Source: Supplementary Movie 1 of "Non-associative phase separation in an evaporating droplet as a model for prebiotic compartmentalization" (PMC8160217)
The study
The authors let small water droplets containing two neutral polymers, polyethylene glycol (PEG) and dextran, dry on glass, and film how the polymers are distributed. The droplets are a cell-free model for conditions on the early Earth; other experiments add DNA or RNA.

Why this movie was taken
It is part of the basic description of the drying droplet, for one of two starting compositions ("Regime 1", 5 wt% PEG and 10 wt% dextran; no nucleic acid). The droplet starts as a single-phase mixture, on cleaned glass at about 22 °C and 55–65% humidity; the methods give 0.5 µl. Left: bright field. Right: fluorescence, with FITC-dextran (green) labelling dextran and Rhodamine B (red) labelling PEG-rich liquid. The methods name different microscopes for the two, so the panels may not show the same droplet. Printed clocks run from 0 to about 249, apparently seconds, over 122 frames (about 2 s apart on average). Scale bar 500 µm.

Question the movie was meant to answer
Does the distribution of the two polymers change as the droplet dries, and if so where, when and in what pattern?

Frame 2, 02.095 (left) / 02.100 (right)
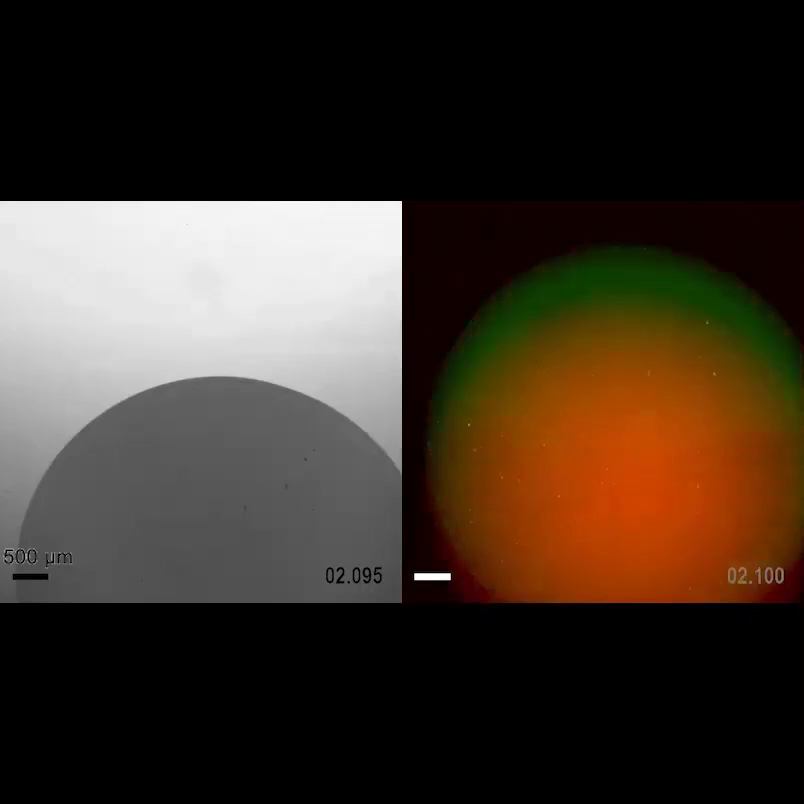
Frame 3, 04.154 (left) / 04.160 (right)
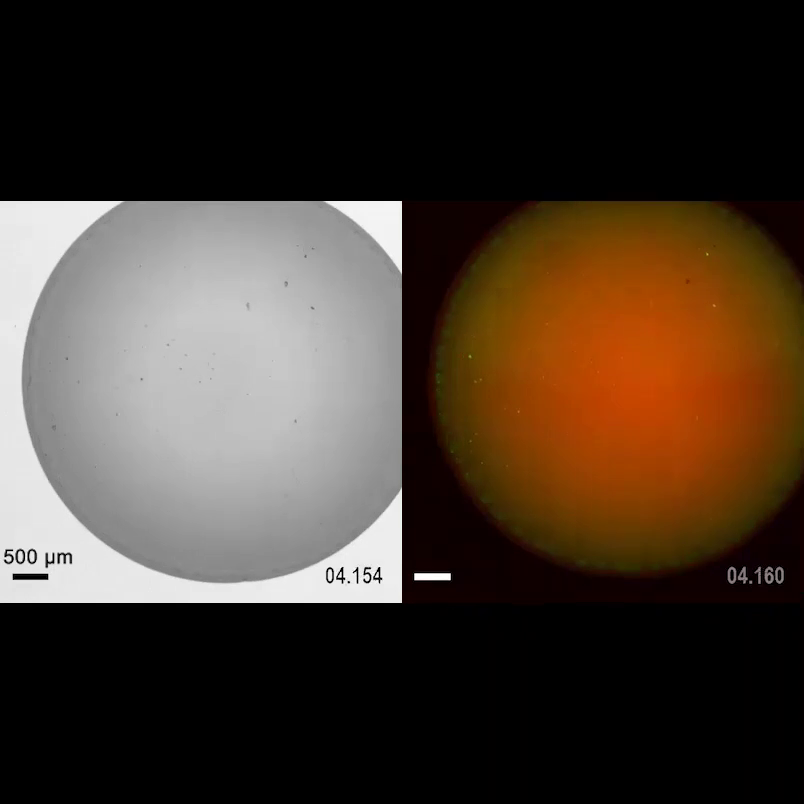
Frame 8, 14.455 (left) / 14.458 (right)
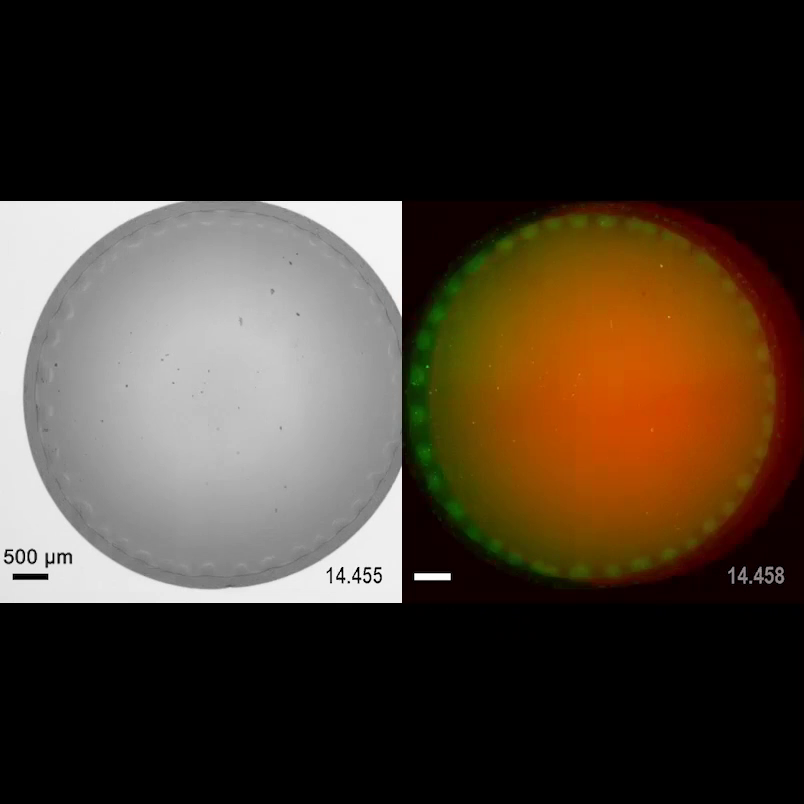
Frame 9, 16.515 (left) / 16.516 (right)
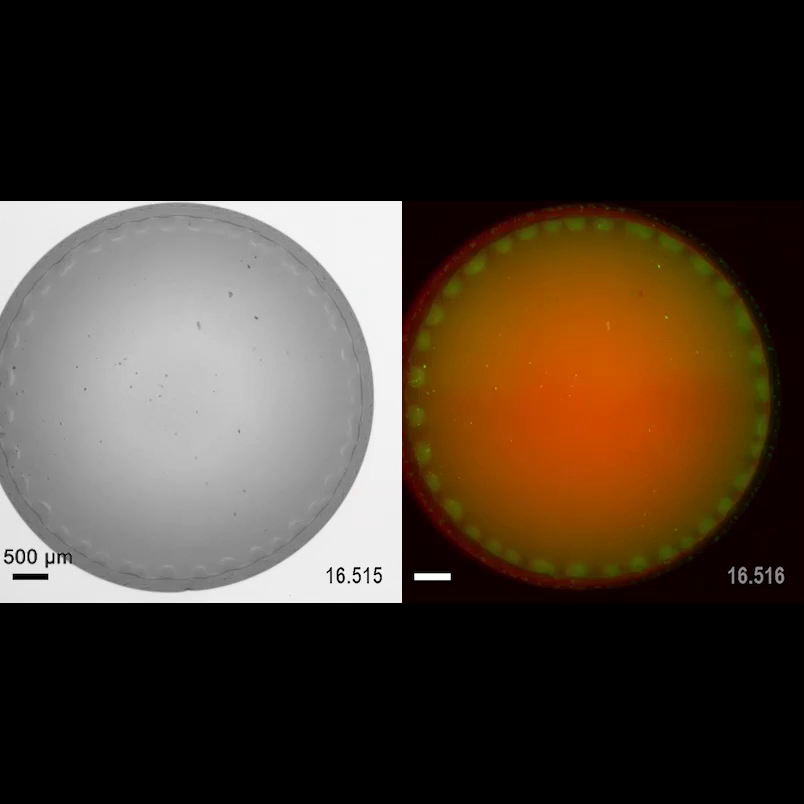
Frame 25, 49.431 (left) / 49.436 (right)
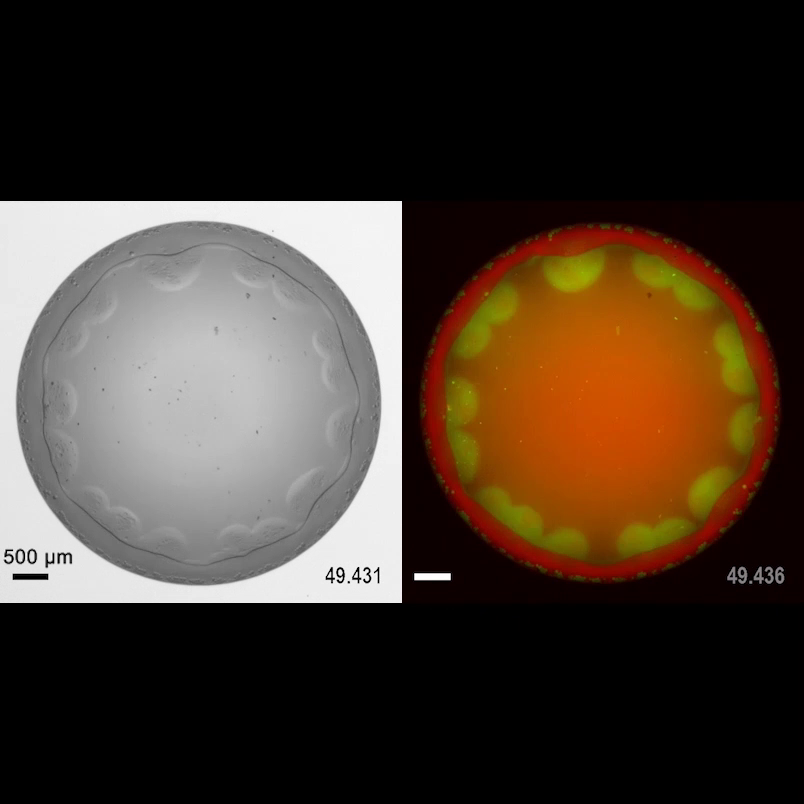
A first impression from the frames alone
A regular necklace of dextran-rich bodies coarsens by near-halvings, and faster than simple slowing-down coarsening would predict. Frames show about 35 evenly spaced bodies at about 14 s, about 16 at 49 s and seven by about 66 s, with two-lobed fusion intermediates. The first near-halving takes about 35 s and the second about 17 s. Ordinary coarsening usually slows as spacing grows, so this speed-up needs an extra cause. Inference: continued growth or lateral spreading along the margin could push neighbours together, or the selected wavelength could grow as the contact zone thickens. Pairwise fusion would produce successive halvings. The origin of the initial spacing is unknown (contact-line instability, solutal Marangoni cells, or spacing of nucleation sites).

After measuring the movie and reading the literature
Dextran beads at droplet rim merge in pairs
In one drying polymer droplet, about 32 dextran-rich beads around the edge fused first in twos, closing their narrowest gaps early, and seven large lobes were left; whether the merging truly speeds up cannot be decided.

What could not be settled comes first. The claimed speed-up is neither confirmed nor excluded. Fluorescence gives 11-13 bodies at 49.5 s, bright field 15-16, because bright field still splits two-lobed bodies. In fluorescence the second halving is shorter at four of five thresholds, but by 2-6 s, not 35 s against 17 s, and the log count shows no significant curvature. Bright field permits a larger speed-up only at its strictest setting. Loss then stops at seven lobes.

Two parts of my first explanation also failed. Spacing is not held at a fixed multiple of thickness: the ratio rises from about 2.7 to 4.2, and changes in spacing do not follow changes in depth or thickness. Nor do bodies clearly widen in place: peaks moved closer before 14 of 15 merges that could be followed, although a filling bridge can shift a peak.

What is seen: about 32-38 evenly spaced dextran-rich bodies ring this droplet at 16.5 s. The panels show one droplet, and bright-field counts agree with fluorescence at 20.6 s and from 29 to 43 s. Between 18.6 and 31 s, 32 bodies became 20 as 12 pairs and 8 singles. No triples appear at 16 of 16 threshold and end-frame combinations, which overlap. This is unlikely under random loss of boundaries, but closing narrow gaps first would also produce it. The second round alone does not differ from chance (p=0.08).

Seven of 32 early boundaries last to the seven-lobe stage. All seven had wide free gaps, as did 9 of 25 that were lost, so gap width biases survival without deciding it. Fusion across the narrowest gaps while evaporation feeds the rim fits best. Marangoni pairing remains a real rival; neither flow nor height was measured, so cause is untested.

Rim lobes appear in 0 of 5 other movies by eye, though movies 2-4 show rings of small merging droplets; a counted control was unreliable early. Stills of a second Regime 1 droplet show about 20, 15 and 8 lobes, so declining number is seen in two droplets and pairing tested in one.

The paper reports lobes that coalesce and coarsen. Its size plot follows other droplets. Repeated pairing at a drying rim is known for nanoparticle jets (PMC6494804). What remains is a counted merger tree: a modest new case of a known kind.

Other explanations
1. Pairing of solutal Marangoni cells or local inflow that draws neighbours together. For: peaks approached in 14 of 15 merges; the paper computes Marangoni-dominated flow; contact-line jets are reported to approach and pair (PMC6494804). Against: seven long-lived boundaries barely moved; the published pairing slows. No velocity measured. About 30%.
2. Wavelength selected by thickness of the contact zone. Against: ratio drifts and increments do not correlate. About 5%.
3. Ostwald ripening. Against: two-lobed fusions are seen; not excluded for small late bodies. About 5%.
4. Capillary breakup or evenly spaced nucleation sites set the first spacing. Untested; concerns origin, not merging.
5. Counting or tracking artefact. The necklace and early pairing survive thresholds, and the counts agree with bright field to 43 s; the late counts and the speed-up do not agree between channels. About 5% for pairing.
6. Pairing looks orderly simply because near-equal, near-even bodies close their narrow gaps first. Likely, and it makes the finding ordinary; the random-loss null does not exclude it.

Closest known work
PMC8160217 (source, opened): same lobes, coalescence and coarsening; it lacks lobe counts and merger order in what I read.
PMC6494804 (nearest other paper, opened in passages): contact-line jets in drying nanoparticle droplets pair repeatedly, wavelength 127, 222, 337, 720 um, neighbours approach, pairing slows. Same: pairwise wavelength growth at a drying rim. Differs: vortices, no phase separation.
PMC8954583 (opened in passages): dilute dextran-PEG droplets, dextran ring turning into periodic domains, then strings. Same polymers and periodic rim; no halving sequence in those passages.
PMC6351649 and PMC5827038 (search results only): oil ring from coalescing microdroplets; rim breakup into a ring of drops.
Left as new: a counted merger tree for phase-separated rim bodies in one droplet (32 to 20 as pairs and singles; narrow gaps tend to close first).

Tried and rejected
Speed-up of 35 s then 17 s: not reproduced in fluorescence; a smaller speed-up is unresolved. My earlier statement that 16 bodies at 49 s was a miscount: withdrawn after bright-field counting. Spacing tied to depth or thickness: not supported once the shared time trend is removed. Bodies widening in place: weakened by approach in 14 of 15 merges. Synchronous halving: rejected, 8 of 20 bodies were still single at the first pause. Pairing in the second round alone: not shown (p=0.08). My claim that boundaries moved up to 8 degrees used unrestricted nearest linking and may have swapped one boundary in frame 9; replaced by the step-limited track from frame 10. Separate droplets in the two panels: rejected. Movie 2 component counts as a control: too unreliable early. Absolute lengths: not used.

